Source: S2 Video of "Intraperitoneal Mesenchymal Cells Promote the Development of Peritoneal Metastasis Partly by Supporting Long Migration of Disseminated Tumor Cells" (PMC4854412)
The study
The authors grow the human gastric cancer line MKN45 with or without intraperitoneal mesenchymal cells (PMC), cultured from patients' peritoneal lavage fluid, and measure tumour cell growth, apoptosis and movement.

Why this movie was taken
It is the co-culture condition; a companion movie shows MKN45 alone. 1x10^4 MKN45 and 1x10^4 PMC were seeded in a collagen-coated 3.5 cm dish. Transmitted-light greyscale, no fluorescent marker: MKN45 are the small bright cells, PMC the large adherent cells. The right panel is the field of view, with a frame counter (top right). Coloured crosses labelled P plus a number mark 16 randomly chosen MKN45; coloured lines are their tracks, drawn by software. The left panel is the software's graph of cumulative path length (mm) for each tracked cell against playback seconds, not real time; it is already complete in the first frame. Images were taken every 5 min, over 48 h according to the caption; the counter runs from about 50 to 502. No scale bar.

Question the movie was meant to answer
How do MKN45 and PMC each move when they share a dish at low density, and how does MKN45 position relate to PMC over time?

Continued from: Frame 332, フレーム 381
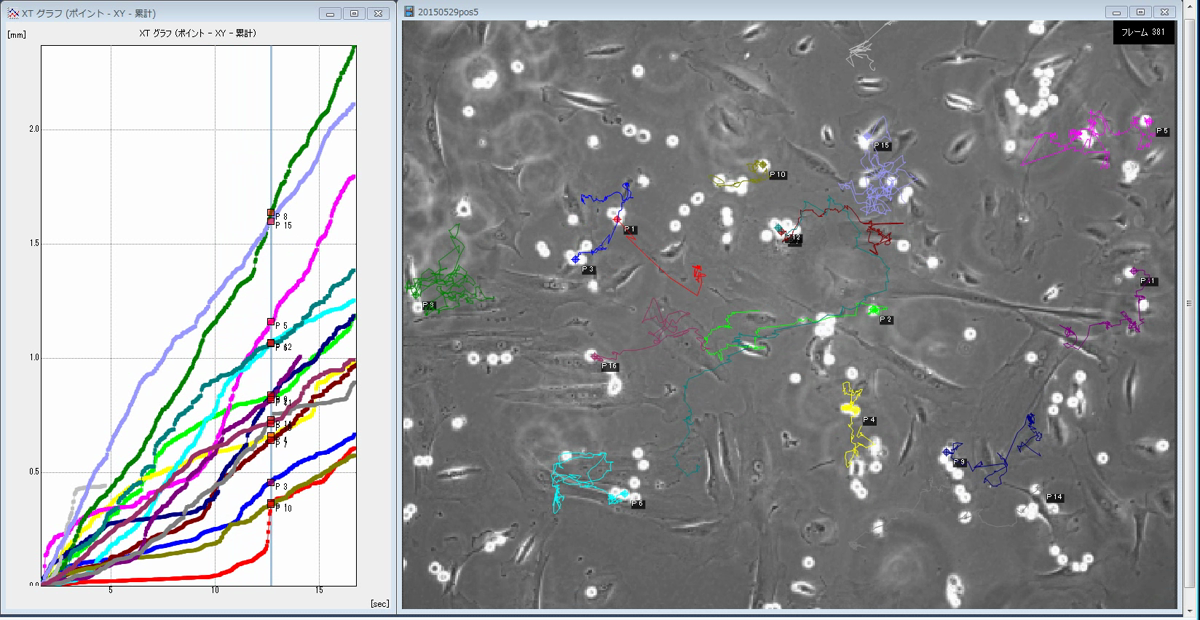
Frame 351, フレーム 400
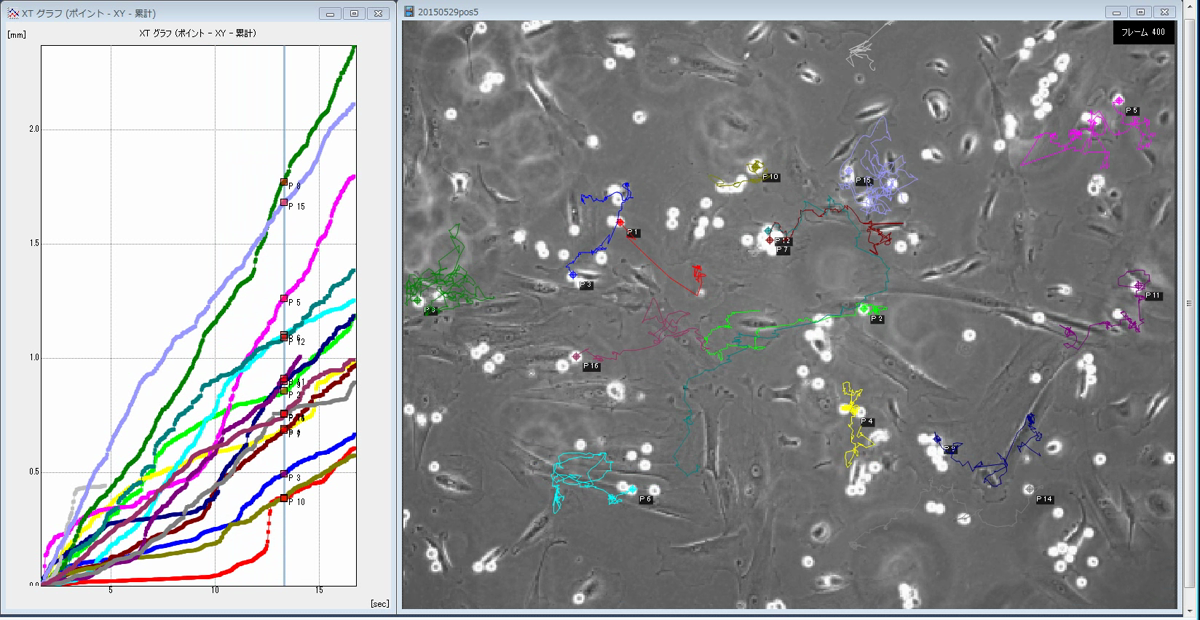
The branched PMC near P14 reverses, withdrawing the arm it had put out toward P9's side and taking most of its tumour cells with it, so transport direction depends on which end of the mesenchymal cell holds. In the first half of these roughly 1.6 h, the cells around its body moved about 0.1 mm away with it, toward a second group lying near its far end beside another spindle. That second group stayed almost in place, so the two merged by one-sided approach. Cells keeping company with a retreating body fit carriage, probably by a withdrawing, actomyosin-driven process, better than independent crawling. P14 was left behind, alone and almost still, so its hold on that PMC evidently failed while its neighbours' held; last note's carriage was brief.

P1 hardly moved after its sudden trip, which supports a one-off release rather than a lasting switch to motility. P8 and P5 each added roughly 0.1 mm or more, P8 by shuttling within its old patch and P5 by shifting a short way. P12 and P7 remain together as their clump tightens, while P2 and P4 stay still.

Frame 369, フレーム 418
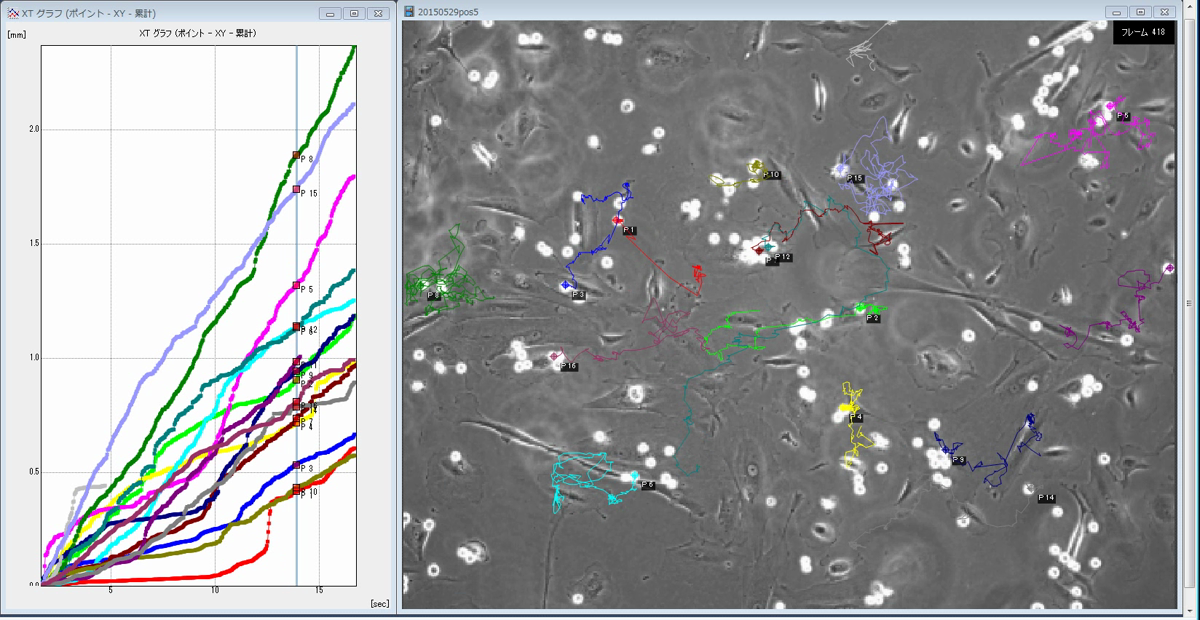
The PMC keep gathering tumour cells locally, now around P16. Over about 1.5 h, a group of about four MKN45 and the pair including P16 moved toward each other by about 40 micrometres each, closing more than half their gap. The dark body of a PMC lies between the two groups, and it narrowed as they approached, so a PMC drawing both ends in is plausible, though the pull is not visible and crawling along it remains possible.

Shape change alone does not carry cells. The PMC beside P6 became a thick, phase-bright, long spindle, probably as its flat margins drew in, yet P6 and its neighbours only shuffled near its end. Another spindle nearby branched and flattened within the same period with no obvious passengers. Transport thus seems to need an adherent contact.

P8 added roughly 0.11 mm by shuttling within its old patch, and P11 moved outward to the field edge. P7 and P12 stayed together; P1, P2 and P4 barely moved.

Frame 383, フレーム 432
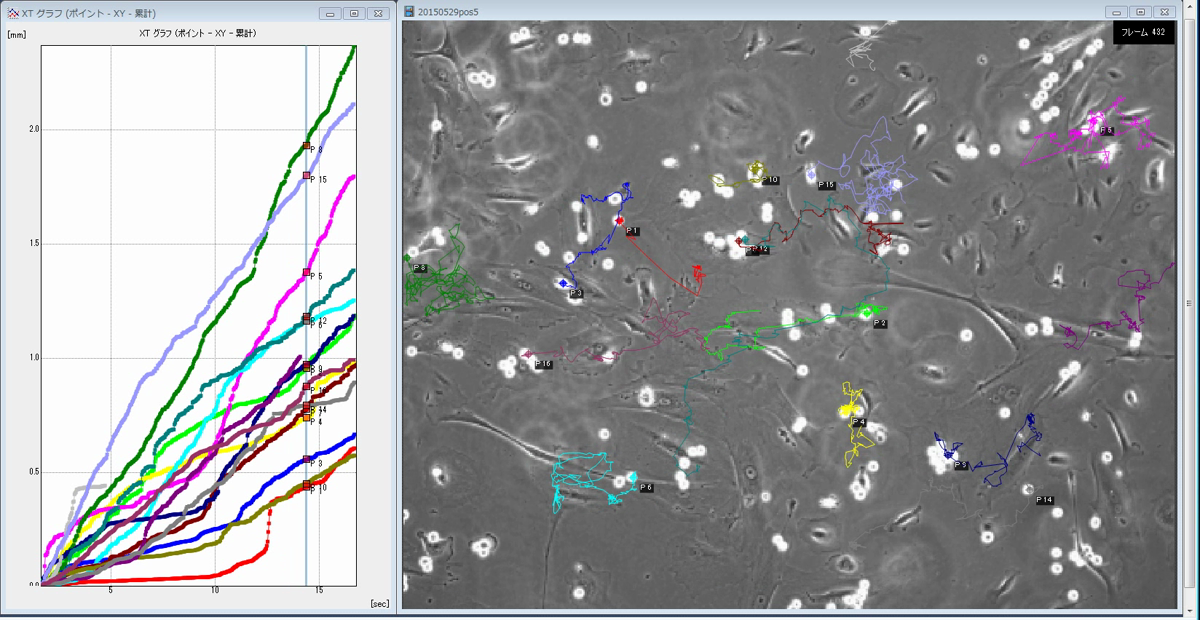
The PMC are loosening some tumour cell associations while others hold. Over about 1.2 h, the cell carrying P15's mark moved out of the patch it had shuttled over for many hours, quickly at first and then slowing as it turned. It was no smooth round cell here: it showed a dark centre at first, put out and withdrew short ruffled protrusions, and became elongated. So it was probably crawling by itself, either as a compact PMC with P15 on top or with the mark passed from P15 to that PMC; a tumour cell that spreads is less likely. P7 and P12 again moved together, consistent with a shared hold, and the clump beside P9 became more compact. P16 kept shifting toward the group that had been approaching it, continuing the local gathering.

Beyond P2, two closely aligned PMC spindles separated into a fork as one thickened and bent, yet a round cell near them stayed in place. A spindle also came alongside P4 without displacing it. Both cases support the need for an adherent contact. P8 moved outward to the field edge, and P11 has left the field, so its later behaviour cannot be followed.

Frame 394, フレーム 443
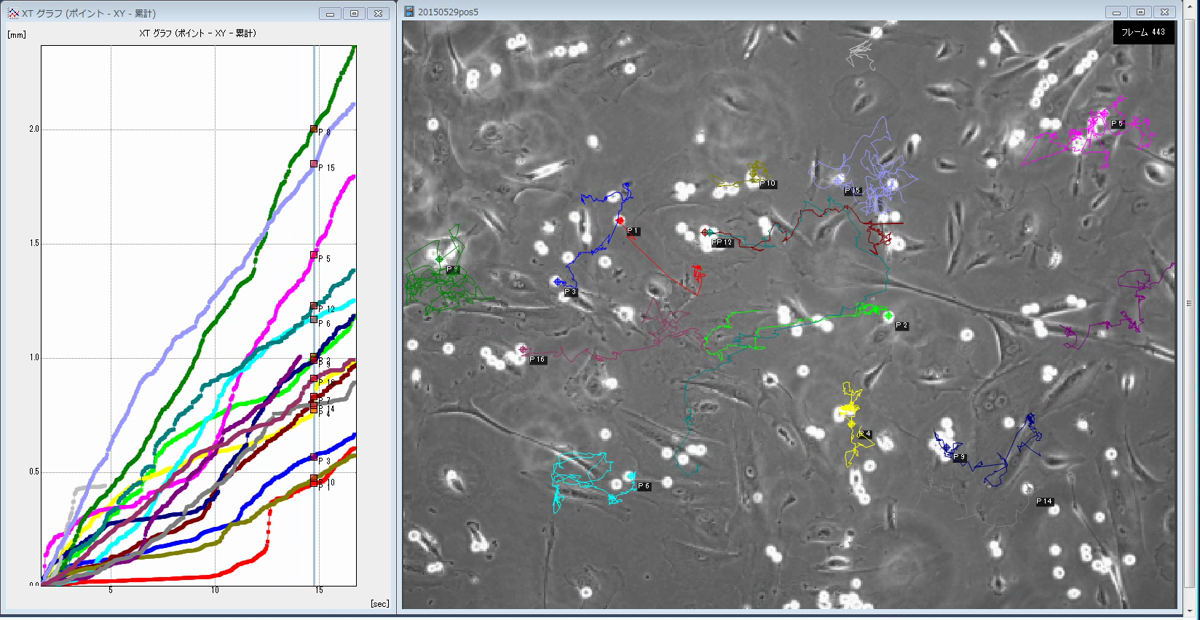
A PMC finally displaced P2, showing that a long-still cell can be moved. Over about 55 minutes a flat PMC already lying beside P2 drew into a narrow spindle ending against it, and P2 then shifted about two cell diameters outward. The PMC flattened again and its body stayed close to P2. The end of the spindle probably pushed P2, or adhered briefly and tugged it; P2's long stillness was therefore not a lack of mobility.

The cell at P15 turned back toward its old patch after a compact PMC came against it. The two shifted together at first, then P15 went on as that PMC lengthened beside it, so PMC contact probably redirected it, although the ruffled outline seen earlier means it may also crawl. P7 and P12 again moved together with their clump, slowing at the end, and P8 came back from the field edge.

Between P2 and P6, a slender PMC forked, then shortened into a rounded, phase-bright body. It may be losing its hold on the collagen or rounding up for mitosis; no division is visible yet.

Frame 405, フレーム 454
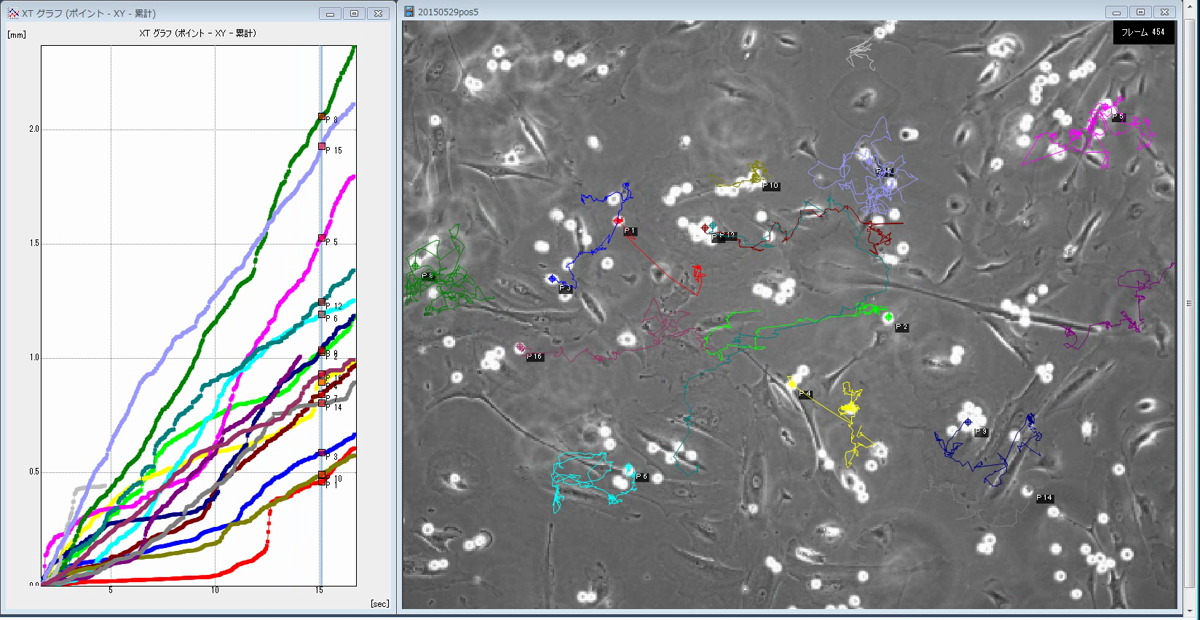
P4 leaves its long-held place in a sudden step, much as P1 did. The blob at P4 enlarged, then within about ten minutes moved about 0.1 mm almost straight, ending among other round cells; its old site emptied while its neighbour stayed, so this is not just a tracking switch. Only after that did the rounded PMC between P2 and P6 re-extend, with no division visible, and reach P4's new place, while the margin of a broad PMC beside it sharpened into a long, slender edge. The lengthening spindle therefore did not pull P4 there. Division or collision followed by loss of grip and drift fits best, though the rounded PMC's thin process pointed that way and a brief tug cannot be excluded.

Beyond P2, a row of MKN45 cells shifted along a long PMC process toward P2's side and drew closer together. The nucleus of a small PMC lying among them moved with them, so carriage is likelier than crawling. Near P9, a broad PMC narrowed into a spindle, and P9 and its clump moved together by nearly 60 micrometres without breaking up.

P15 returned well inside its old patch, so its outward trip was temporary. P2 and P1 barely moved.

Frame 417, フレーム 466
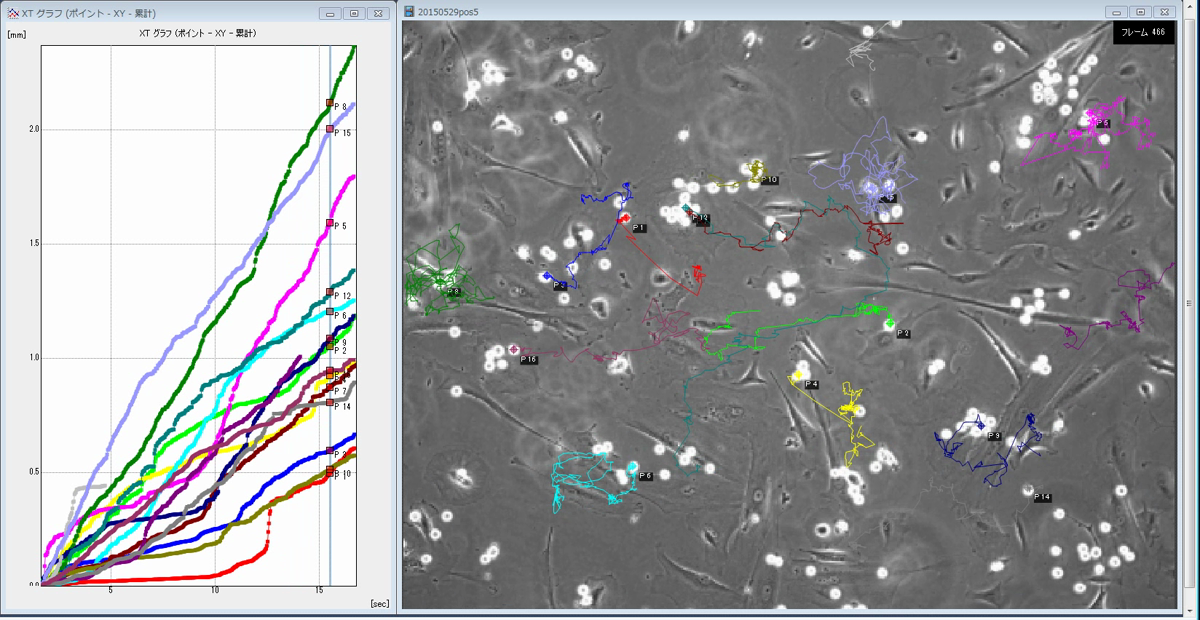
The PMC beside P4 rearrange without taking P4 along. Over about an hour two PMC that had crossed beside it parted: one became short and star-shaped, the other remained a long spindle, yet P4 and its neighbours moved only slightly. P4 evidently regained some hold after its sudden step, and PMC arriving and leaving so close passed little force to it.

P7 and P12 stayed close and travelled on toward P1's side, while their clump of about eight drew a little tighter. A short row of tumour cells beside it merged with the cells reaching toward P10, forming a looser chain; a slender process spanned that gap early in the hour, so a shared PMC process may have lined them up, though the pull itself is not visible. P10 itself barely moved.

Between P3 and P16 a PMC spindle shortened into a compact, brighter body, probably losing grip at its ends, while P3 hardly moved, again showing that PMC contraction alone does not move neighbours. P15 and P5 kept shuttling within their old patches.

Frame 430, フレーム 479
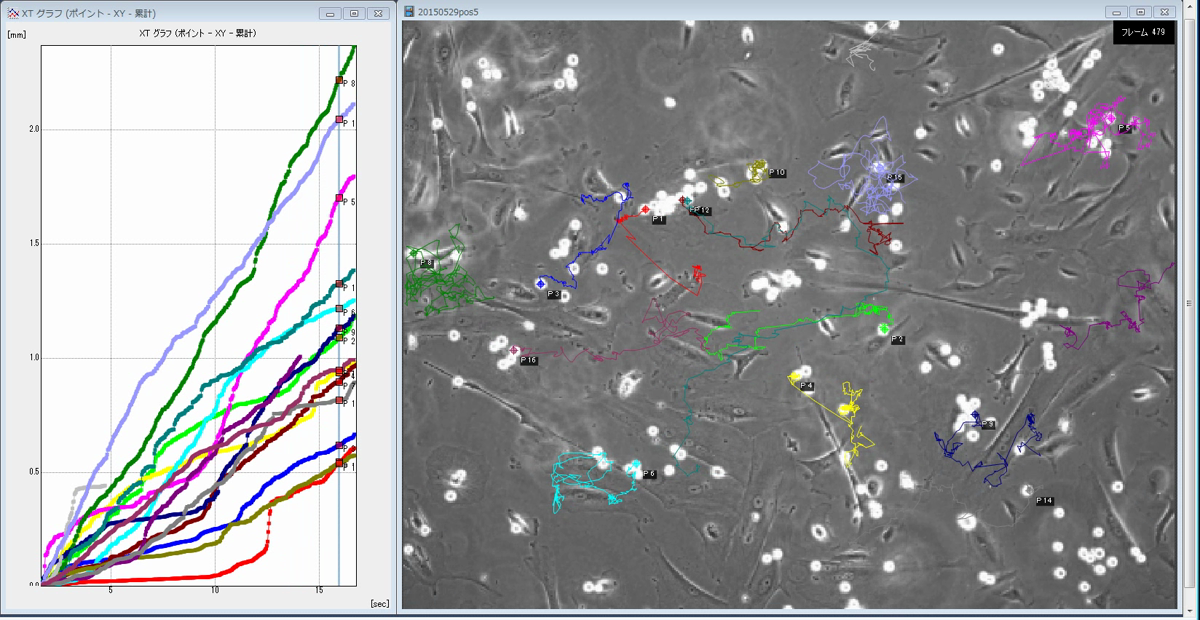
The PMC pull some tumour cells together while one group breaks up, and P1 has now joined a group. Over about 65 minutes, P1 held still at first, then moved roughly two cell diameters into the end of the P7/P12 clump, which stretched toward it into a line reaching most of the way to P10. The movement from both sides suggests a shared PMC process or surface, though none can be picked out, and tumour cell adhesion may help join them.

Below P4's old path, a PMC spindle lengthened and thickened through a group of round cells, which scattered, leaving a few along it. A growing process can therefore divide a group, probably by pushing cells aside or breaking weak contacts. P4, near its other end, stayed put.

Beyond P9, a long PMC withdrew its extended process and became compact, then partly re-lengthened, while the tumour cells beside it barely moved. P9's own clump changed from an arc to a tight stack. P5 and P8 kept shuttling, each adding about 0.1 mm.

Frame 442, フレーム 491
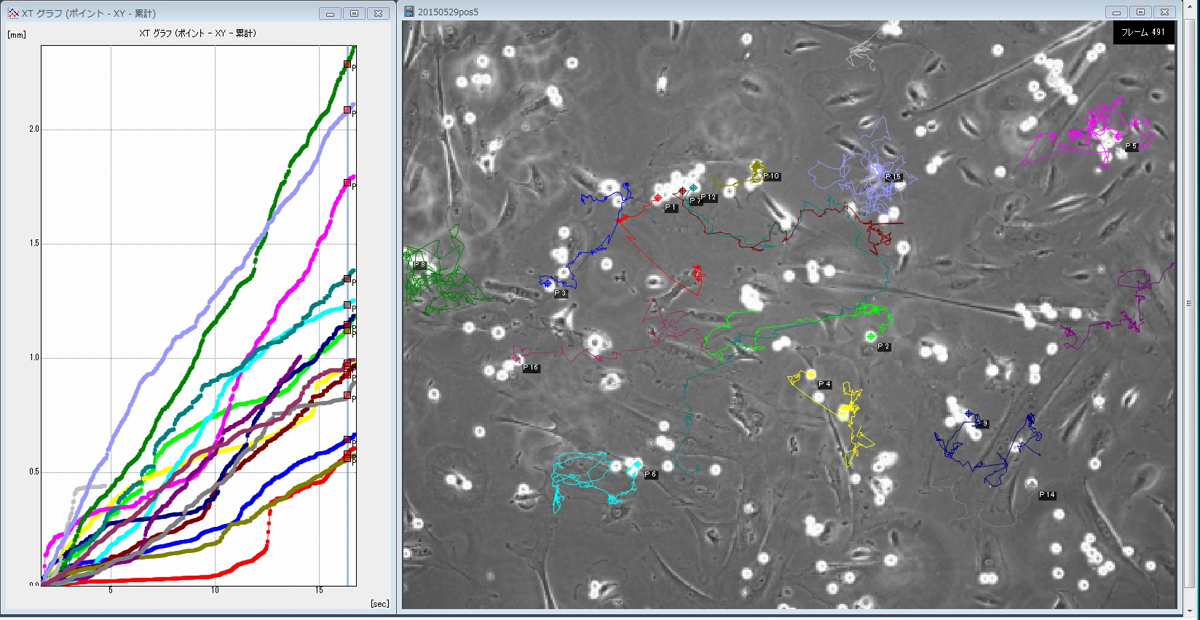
The PMC and tumour cells are still splitting and regrouping locally. Over about an hour, the MKN45 group between P12 and P2 divided: part drew into a tight clump and stayed almost in place, while three or four cells remained apart in a short chain near a long PMC process. The two parts were probably held by different contacts, though loose tumour cell adhesion may be what keeps the clump compact.

The cells scattered around the lower end of the spindle near P4 regathered beside it while the spindle thinned and lost the curved flat margin at its side, so that scattering was temporary. P4 moved little, as did P2.

P1, P7 and P12 edged together toward P10 as their line thickened into a clump, confirming P1's incorporation. Near P4, single round cells appeared and vanished within minutes, too fast for crawling; some MKN45 are probably barely attached and drift, which keeps drift a possible explanation for abrupt jumps such as P1's and P4's. P8 and P5 kept shuttling, each adding under 0.1 mm.

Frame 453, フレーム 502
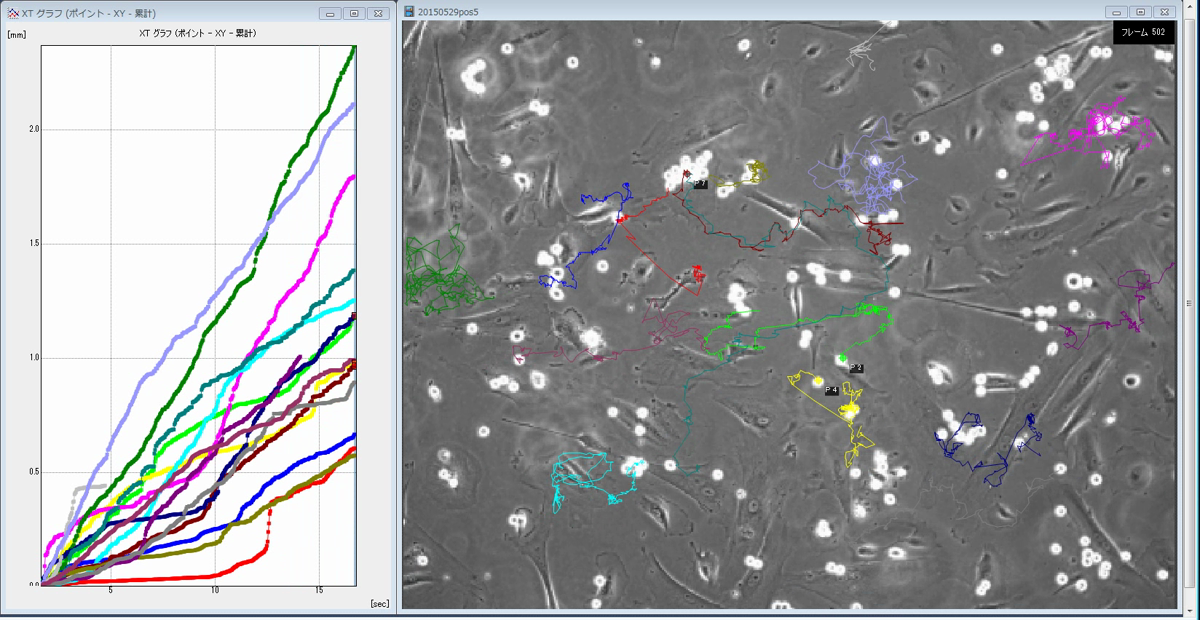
The PMC are still regrouping tumour cells as the movie ends. Between P3 and P16, the compact PMC re-lengthened within about half an hour, reached a small MKN45 group, then spread beside it. A second group just beyond drew in and joined the first over the same period. Probably the arriving PMC pulls or gathers them, though the pull itself is not visible; P16 barely moved and kept apart.

P1, P7 and P12 tightened into a rounder clump that stayed separate from P10, so the earlier approach did not end in merger. The chain between P2 and P12 lengthened, while the neighbouring tight clump held. P2 moved about three cell diameters, roughly halving its gap to P4, with no clear pulling PMC.

Over the whole record, P8 and P15 accumulated over 2 mm mainly by shuttling in company with small motile PMC, which fits riding on one PMC after another; P15's mark may sit partly on a PMC itself. In the companion dish without PMC the longest path is about 1.2 mm and most are below 0.8 mm, so PMC probably add movement, but one field of each cannot separate contact from secreted signals.

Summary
PMC grip the collagen, crawl and repeatedly lengthen and shorten, while weakly spread MKN45 cells stay put, shuttle or change groups around them. Times run from the first frame (counter 50) at 5 min per count, about 37.7 h in all. At the start, MKN45 cells were mostly single or paired. By 4.75 h (107), P15 was moving with a PMC while isolated P1 stayed still. By 14 h (221), P6 had begun moving beside a broad PMC, and it then circled that PMC's nucleus (by 275). From about 21 to 25 h (305-345), groups gathered, opened and re-formed, and P5 moved out at the tip of a lengthening spindle. At 27.6-29 h (381-400), a branched PMC appeared to carry tumour cells one way, then back, leaving P14 behind. P1 jumped near 27 h and P4 near 33 h, each just after its outline doubled or enlarged. By the end (502), round cells were more numerous and more clustered, probably through both division and gathering. Adhesion to moving PMC probably drives much of this movement, but no pulling was seen directly.

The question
The movie answers it largely by description. PMC move by crawling and changing shape (50, 107, 443, 454). MKN45 move in episodes, without obvious leading edges, and often when a PMC arrives or moves beside them: P15 (107), P9 (324), P5 (345), the group on the branched PMC (381, 400) and P2 (443). Their positions often follow PMC bodies or processes, but only temporarily. Contact is not sufficient, since P9 (164) and P1 (362) hardly moved beside PMC, and P11 (221) moved without an obvious partner. In the companion MKN45-alone movie, readable path lengths are about 0.15 to 1.2 mm (median near 0.6 mm), against about 0.6 to 2.4 mm (median near 1.1 mm) here, so PMC probably increase movement. Jumps and clumps occur there too, so those alone do not need PMC. Passive carriage, crawling along PMC and secreted signals remain unresolved.

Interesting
1. P8 and P15 each accumulated over 2 mm of path while mostly staying in small patches. P8 sat on, or at the tips of, successive small PMC, so it probably rode them; P15's mark lay at about 30-32 h on a ruffling cell that may itself be a PMC. The confinement is clear, the carrier moderately likely. Label both membranes, and block integrins or PMC myosin II; shuttling should fall.

2. MKN45 clumps open and re-form within hours (324-381), suggesting weak tumour cell cohesion that PMC forces can overcome. I am confident of the reversibility, less so of the cause. MKN45 is reported to carry a mutated E-cadherin gene, so restore functional E-cadherin and measure clump lifetime with and without PMC.

3. P5, P1 and P4 made nearly straight jumps of about 0.1 to 0.2 mm within 10 to 30 minutes, leaving empty sites, just after becoming two-lobed or larger. MKN45 without PMC do the same. Division probably loosens their hold, as matrix adhesion falls in mitosis in other cells (PMC10104879), and they then drift; collision with a floating cell is the main alternative. Confidence is moderate. Image a nuclear label in MKN45 every 10-30 s, with beads in the medium to report drift; jumps should follow anaphase and stop if division is blocked.

